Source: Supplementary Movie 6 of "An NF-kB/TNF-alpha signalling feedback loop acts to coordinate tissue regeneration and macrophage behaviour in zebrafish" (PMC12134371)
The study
The authors cut the tip of the tailfin of anaesthetised zebrafish larvae, film macrophages by time-lapse microscopy, and test what NF-kB and TNF-alpha signalling do in their response to injury and in fin regrowth.

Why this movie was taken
It is the drug-treated case in a comparison with injured control larvae (DMSO) and larvae given a second NF-kB inhibitor. The larva (3 days post-fertilisation according to the figure legend) was put in 2.5 mM BMS-345541, an inhibitor of the kinase IKK2, immediately after amputation. Red is mCherry from fms:gal4; UAS:NfsB-mCherry, used to label macrophages; the paper does not identify every red structure in view. Single panel, a projection, with the injury at the bottom. The clock at lower right runs from 0:00 to roughly 3 h 40-46 min (small print, minutes hard to read), in 54 frames. Scale bar 50 µm.

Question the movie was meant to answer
How do macrophages move in an injured tailfin when IKK2 is inhibited, in speed and in direction relative to the wound?

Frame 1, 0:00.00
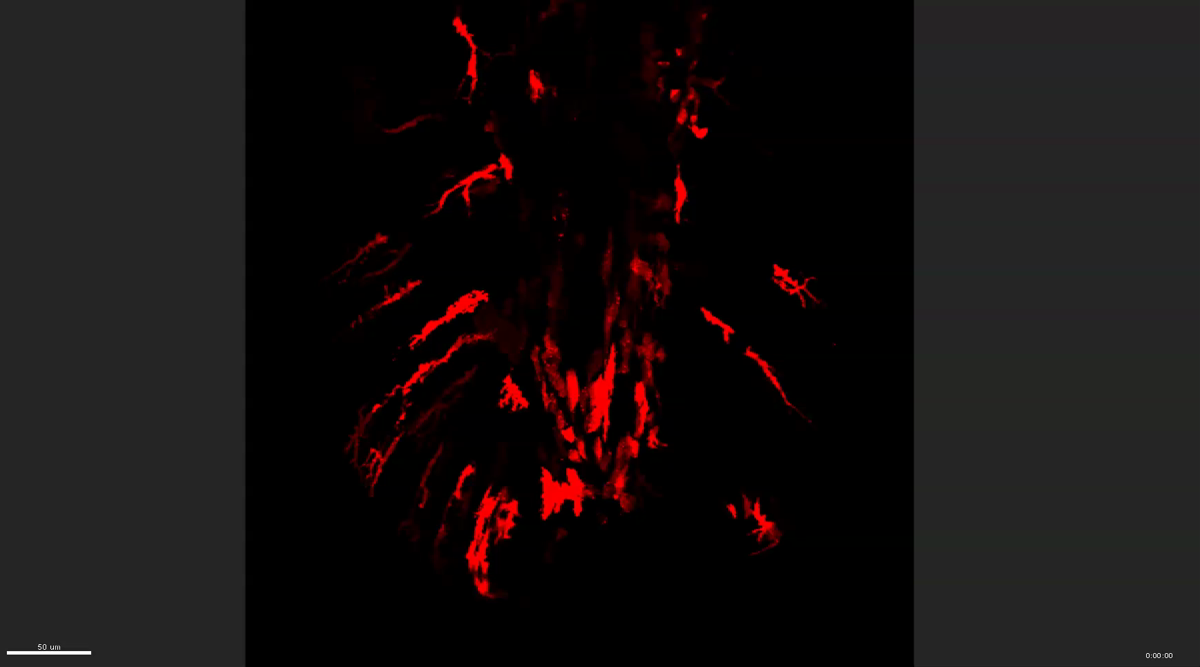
This is the tail of a zebrafish larva just after its tip was cut off: a central axis of muscle, spinal cord and notochord, flanked by a thin fin fold of two epidermal sheets with matrix, mesenchymal cells and wandering macrophages between them. Normally, damaged tissue draws in neutrophils, then macrophages, which clear debris and release cytokines, including TNF-alpha. In other larvae, calcium release and chemokines help recruit the macrophages, whereas reactive oxygen was needed for their activation but not their arrival (PMC8032883, PMC6550045). IKK2 marks the inhibitor IκB for destruction, freeing NF-kB to switch on inflammatory genes. BMS-345541 should block that step, so the movie asks whether macrophages still move quickly and head for the wound.

At the start, mCherry-positive cells are spread along the fin rather than massed at the cut. The compact, branched cells beside the axis and in the fin fold near the wound look most like macrophages. The long, thin processes fanning toward the fin margin could be macrophages stretched along the fin's collagen fibres, but fin mesenchyme is also elongated and branched (PMC5805328). The spindle-shaped signal along the axis is probably partly non-macrophage, since fms is also active in yellow pigment cells and Gal4 lines can express elsewhere. A bright mass already sits at the stump's tip, but one frame cannot show whether it migrated there. Movement will help separate these identities.

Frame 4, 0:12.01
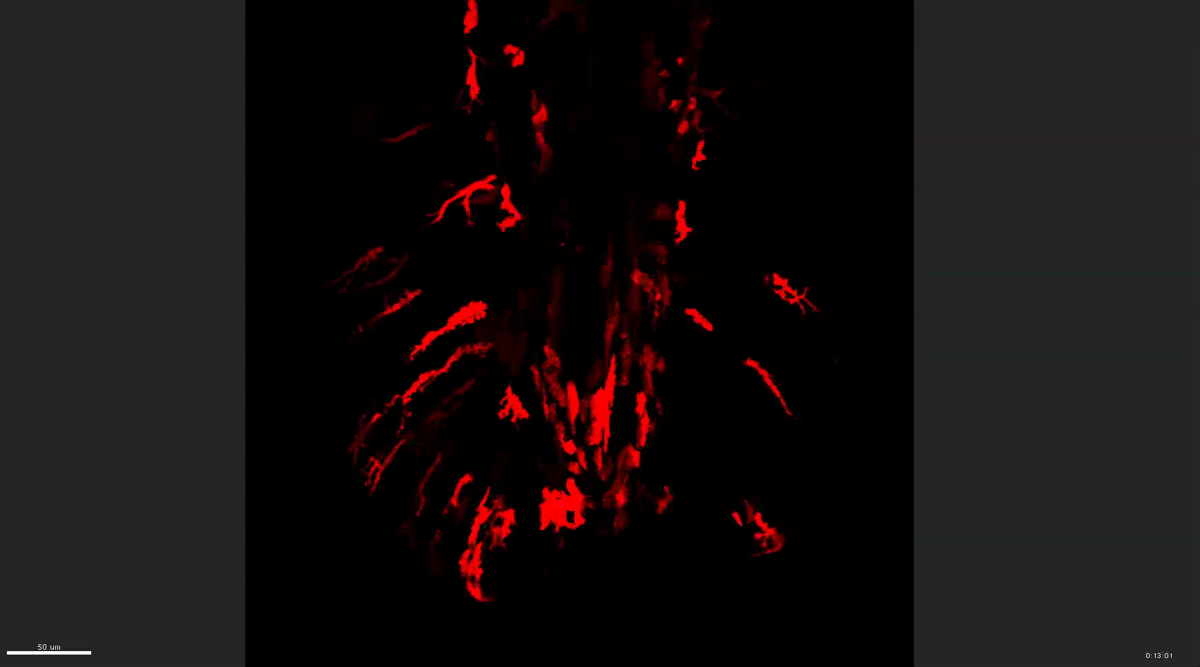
IKK2 inhibition has not stopped macrophage movement: over these roughly 13 minutes several mCherry-positive cells crawl toward the wound along the edges of the axis. I judge this against the fixed fin structures, because the whole tail also slips a few micrometres that way. The fastest, a small cell beside the axis, covers about 30 µm in steady steps, over 2 µm/min. Another pulls free of a branched fin process and travels down the axis while the process stays put, so these were two cells, and more cells enter along the trunk. Such migration probably runs on chemoattractant receptors and actin already in place, which need no new NF-kB transcription, though the drug may not yet have acted fully.

Not all cells head for the cut. One in the opposite fin fold shortens and shifts toward the axis, and the mass at the stump reshapes in place. The fanned processes mostly hold still, which favours mesenchyme, though resting macrophages remain possible.

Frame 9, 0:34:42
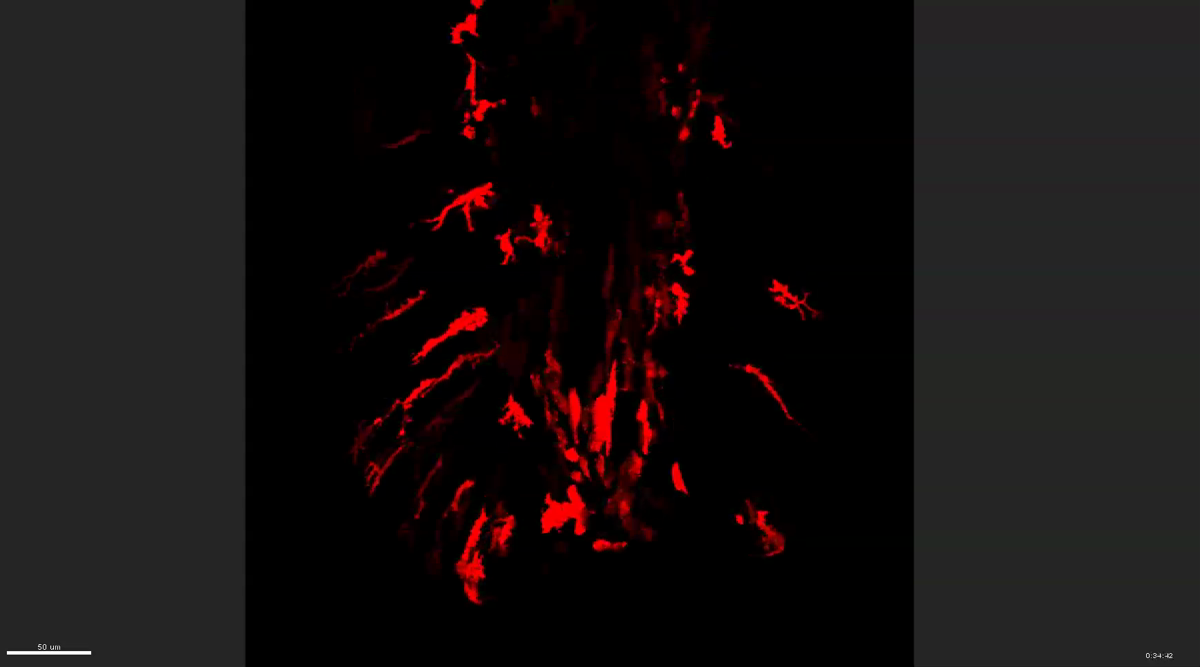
Macrophages keep migrating toward the cut along the edges of the axis, so IKK2 inhibition has still not removed either motility or wound bias, although this larva alone cannot show whether they are slower than controls. The small cell that led earlier reaches the cut edge within about 9 min, then dims among the signal there. Behind it, another turns in from the fin fold, then runs beside the axis toward the wound. It covers about 95 µm in 22 min and accelerates to roughly 7 µm/min, so it probably follows a persistent guidance cue or an easy path along the tissue border. Two cells behind it advance at 2–3 µm/min and nearly meet, while another arrives from the trunk.

On the opposite side, one cell advances only about 1 µm/min; a second emerges from the axis and appears to touch it through a thin extension, though overlap in the projection is possible. A third comes down from the trunk and overlaps the branched process. At the stump, a piece separates from the bright mass and creeps along the cut edge, suggesting that a macrophage there is patrolling. The fanned processes barely move, further favouring mesenchyme, but some branched fin cells also stay put.

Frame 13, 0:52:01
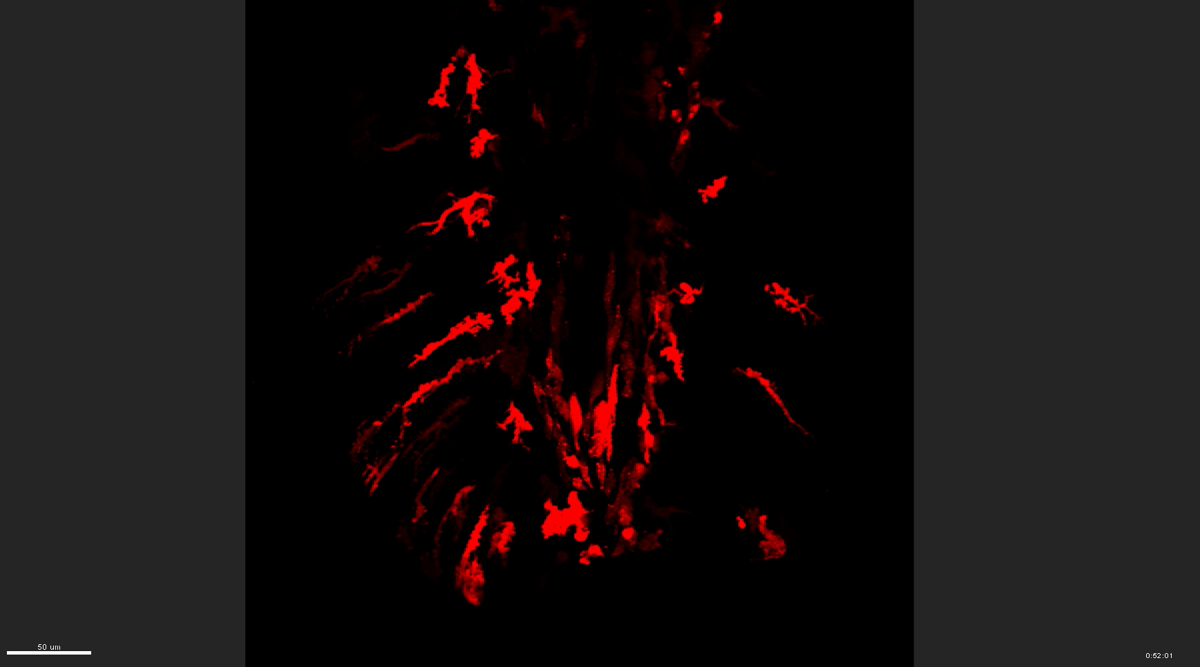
The fastest macrophage reaches the stump beside the axis within about 9 min and then stops as a distinct mover: it slows at the cut edge, and its mCherry signal becomes faint and hard to separate from its neighbours. It may have flattened, moved deeper or joined other cells. Arrest fits arrival at the source of a cue, and shows that IKK2 inhibition did not stop this cell from finding the wound.

Other cells follow at about 2–3 µm/min. On one side, a third cell slips out from the branched fin process and joins the two ahead in a slowly advancing cluster, while another from the trunk reaches that same process and overlaps it. Macrophages thus seem to share a route, perhaps along a matrix or tissue border. On the opposite side, two cells meet, overlap, then part; the leader continues woundward, though their identities could have swapped. At the cut edge, the patrolling cell rounds up and drifts back toward the bright mass. The fanned processes remain still.

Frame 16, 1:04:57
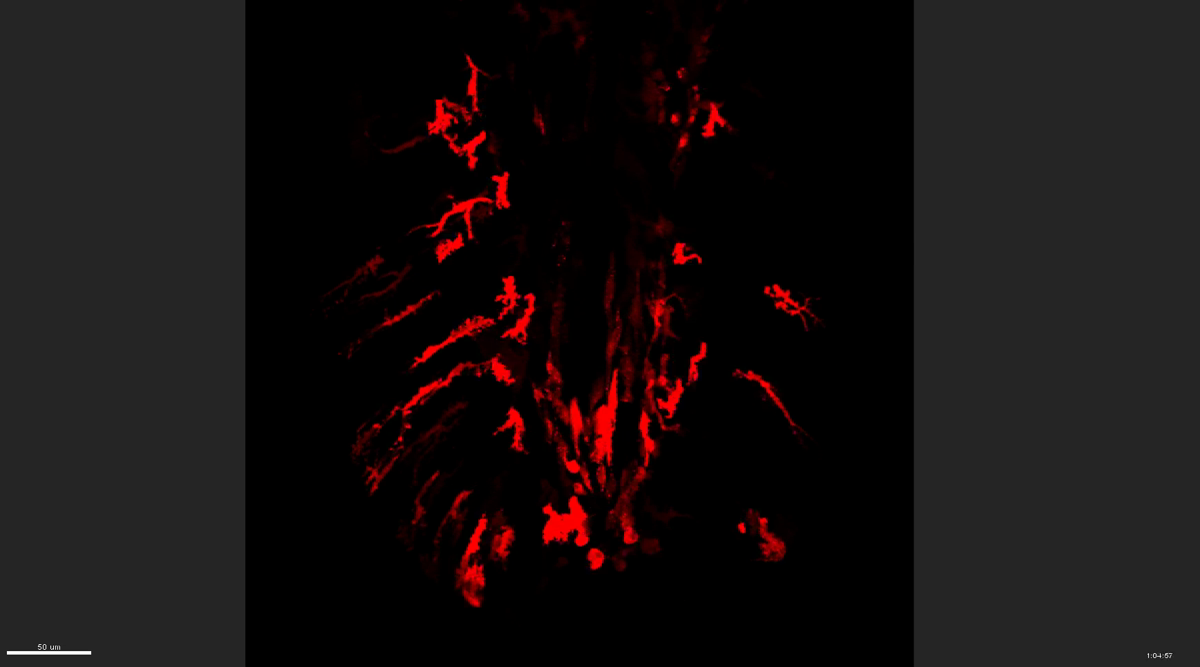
About an hour into IKK2 inhibition, macrophages are still being recruited from further up the tail, so motility and wound bias remain. A newcomer from the trunk covers about 60 µm at 4–5 µm/min. The cell ahead of it moves in from the fin fold to the axis at about 4 µm/min, then slows. Ahead of both, the trailing member of the pair that had met accelerates from about 2 to 4 µm/min and closes on its leader again. Such changes of pace probably reflect local contacts and matrix as well as chemoattractant.

On the opposite side, the cluster breaks up: its leader advances nearly 40 µm at about 3 µm/min to the base of a fanned process while two others lag. The cell overlapping the branched process emerges beyond it, woundward but outward into the fin, so that route is not strictly shared. The process stays put, which suggests that the two are separate structures.

At the cut, the patrolling cell briefly joins the bright mass, then rounds up beside it, perhaps contracting, engulfing debris or dying.

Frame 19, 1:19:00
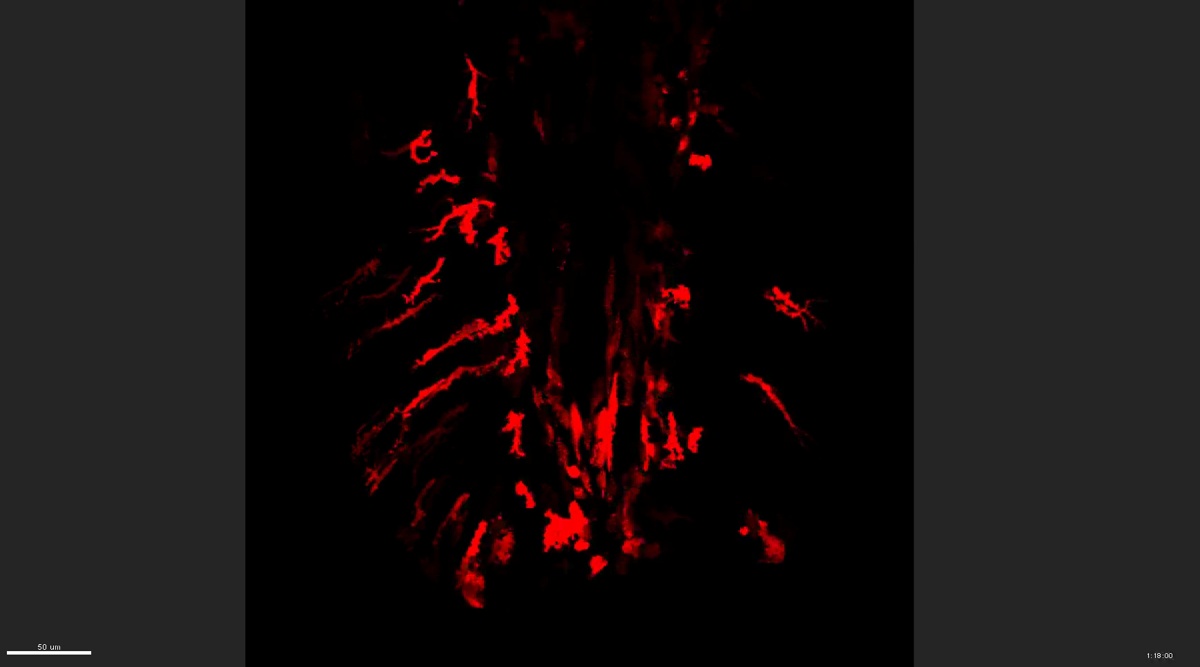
Macrophages keep converging on the cut by 1:18, but their routes and pace differ, which suggests that wound cues persist under IKK2 inhibition while local tissue shapes each path. Beside the axis, the cluster's former leader reaches a cell ahead within about 4 min and overlaps it. The pair stretches toward the cut, then separates, and one, whose identity is now ambiguous, advances almost to the stump's bright mass.

On the opposite side, the trailing cell pauses and extends a long arm toward the axis, then shortens and covers about 28 µm in 4–5 min to draw level with its partner. This looks like probing followed by actomyosin-driven retraction, though the mechanism is inferred. Others behind it advance at about 2 µm/min.

The macrophage that left the branched process moves outward and stretches parallel to the fanned processes, probably along the same matrix tracks. Alignment alone therefore cannot mark mesenchyme; prolonged stillness remains the better clue. At the stump, the rounded cell stays compact, without visibly fragmenting.

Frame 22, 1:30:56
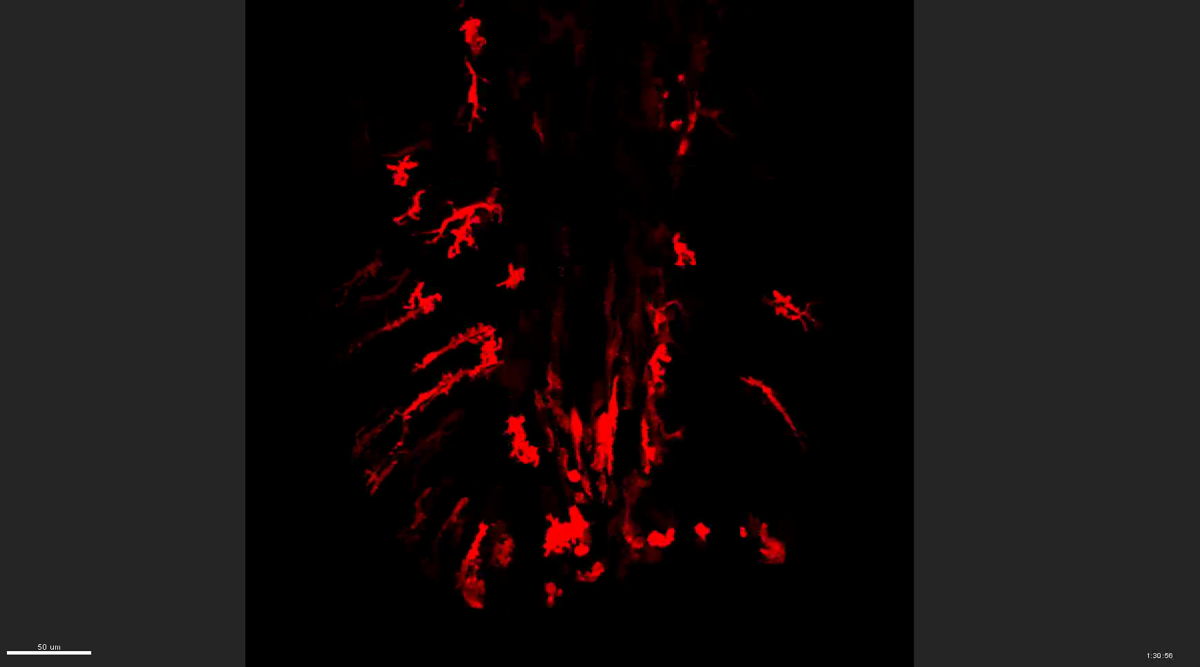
Macrophages now arrive at the cut in numbers, and most change shape there, so under IKK2 inhibition the wound still acts as a destination. The pair beside the axis travels together for about 55 µm, fastest midway at 6–7 µm/min, then separates along the cut edge into two compact cells. On the opposite side, the lead cell reaches the bright mass, slips past it to the wound margin and ends small and lobed. Rounding probably reflects loss of traction or a switch from crawling to engulfing debris. It need not mean death: the earlier rounded cell has lengthened again.

Recruitment continues behind them. Two followers beside the axis advance at about 3–4 µm/min, and a cell leaves the base of a fanned process, stretches and overlaps the one ahead; another cell enters from the trunk. The macrophage that had aligned with the processes shortens and branches, so its alignment was temporary. Two others up the tail drift outward into the fin, so wound bias is not uniform.

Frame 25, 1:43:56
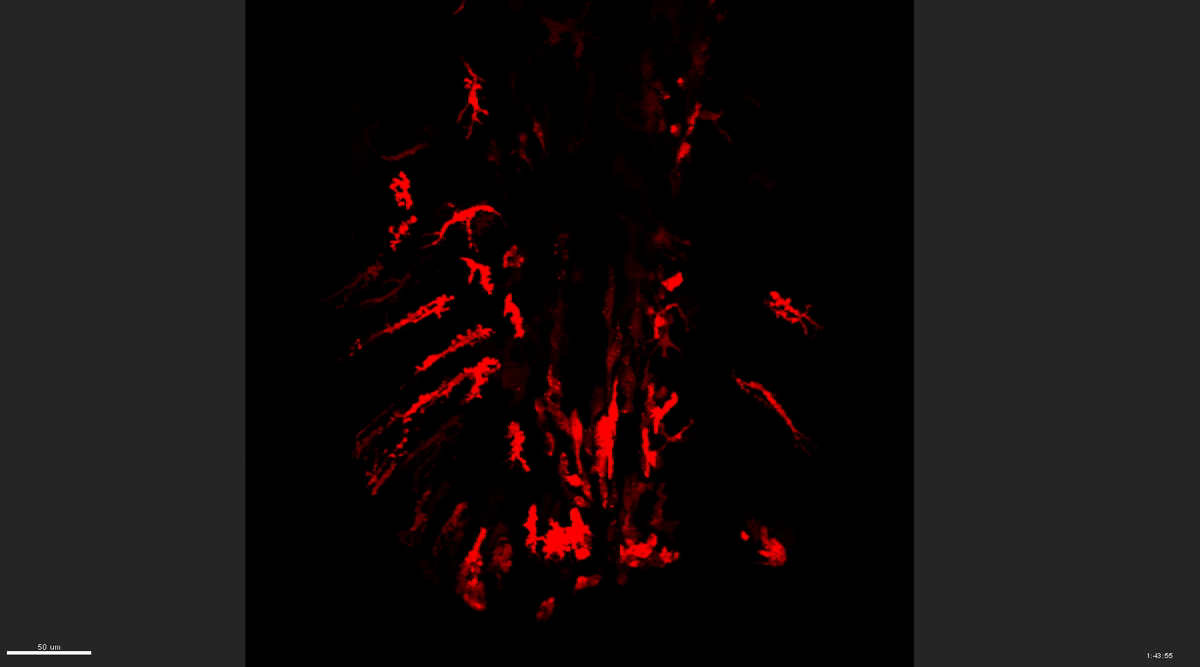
Macrophages are now gathering into clusters at the cut, so under IKK2 inhibition recruitment still ends in local accumulation. Of the two overlapping cells beside the axis, the leader covers about 45 µm at 3–4 µm/min to join the stump's bright mass. The other stays almost in place with a thin arm stretched after it, so contact does not make cells move together. Across the stump, rounded cells draw together along the cut edge, one of them moving back toward the axis, and spread into a lobed group. That renewed spreading again argues against death.

A woundward cell on that side briefly forms a ring, then lengthens; it may be curling around unlabelled debris or holding a large vacuole.

Supply continues at about 2 µm/min: one cell slides along the axis and another leaves the branched process. The macrophage that had shortened realigns with the fanned processes, supporting matrix tracks there. Up the tail, the two that had drifted outward stay in the fin about 25 µm apart, while the newcomer from the trunk slides onto a branched cell and becomes hard to tell from it.

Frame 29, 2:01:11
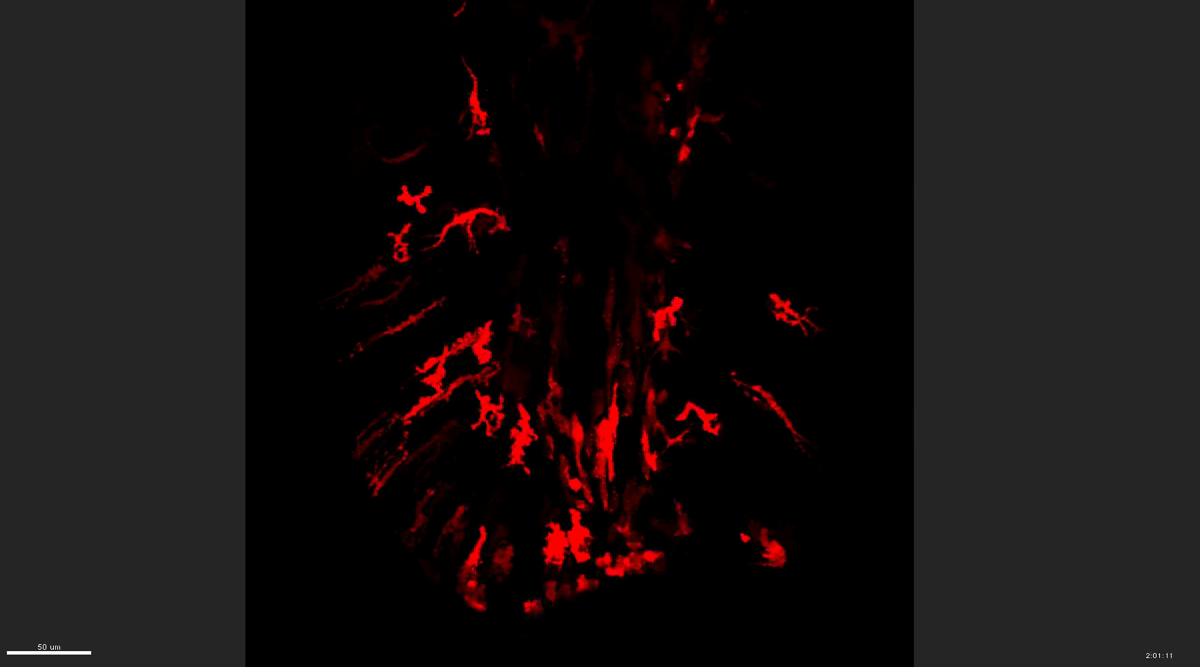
Macrophages are still feeding the wound two hours into IKK2 inhibition, while those already there spread out along it. One cell peels off the stump's bright mass and reaches the cut edge within about 4 min (roughly 5 µm/min). The neighbouring lobed group also shifts and flattens, leaving rounded cells strung along the margin. This suggests that the whole cut edge attracts or retains macrophages, perhaps where damaged cells and debris lie.

Further back, a cell beside the axis advances about 50 µm, slowing from 4 to under 3 µm/min before meeting a nearly stationary cell ahead. Another steps off one fanned process and crosses the next at about 2.5 µm/min. The process it left persists, thin and dim, so part of its earlier brightness was a macrophage lying on it, and these tracks do not confine cells. A third leaves a process base and forms an open ring, again possibly around unlabelled material.

Wound bias remains incomplete: across the axis, one cell reaches the branched process, but another turns outward into the fin.

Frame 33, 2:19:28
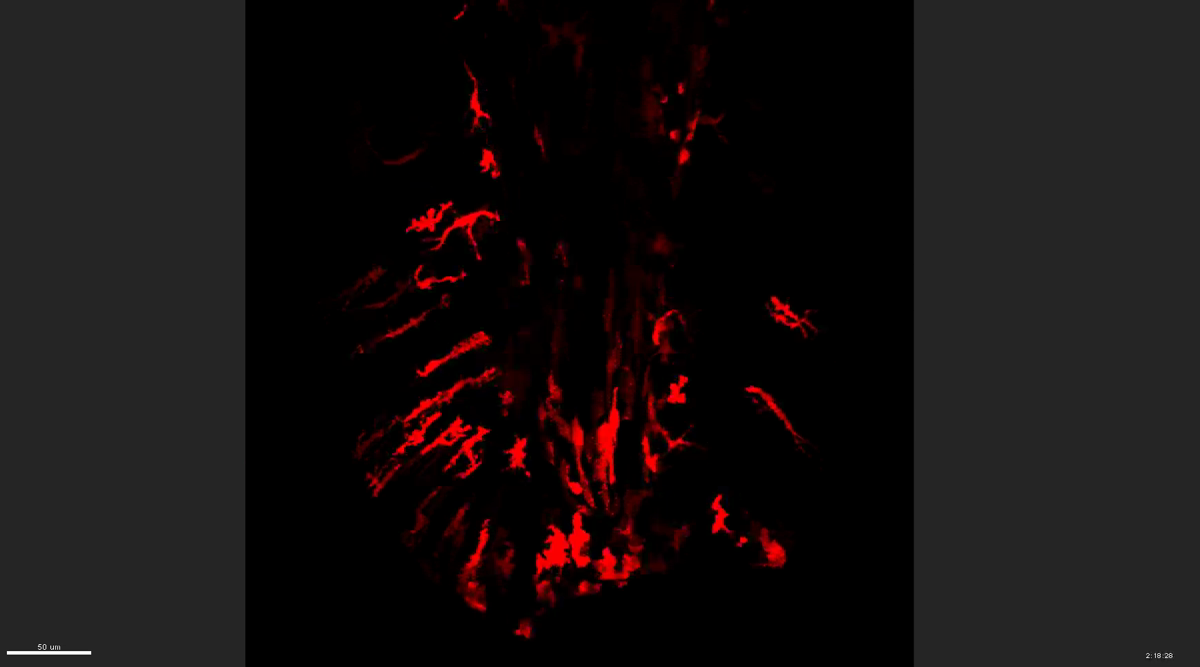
Recruitment remains efficient more than two hours into IKK2 inhibition, but macrophages reach the cut in bursts of movement separated by pauses. Beside the axis, one of the two overlapping cells breaks away, covers at least 40 µm at about 4–5 µm/min and joins the stump mass; its partner stays put. Across the axis, a macrophage lingers at a short branched process, then stretches and runs woundward at about 5 µm/min. Behind it, another slips off a curved structure that persists, so these were two objects, and slows from about 4 µm/min to a halt. Contact and adhesion probably set these pauses.

In the fin fold, the ring-shaped cell opens out, and it and its neighbours settle parallel to the fanned processes, consistent with guidance by matrix. Up the tail, a cell stretches past a branched process and turns back inward, so outward drift can be temporary.

Along the cut, the lobed group gathers closer to the axis, while one cell moves about 15 µm distally, perhaps entering loose wound tissue or being shed.

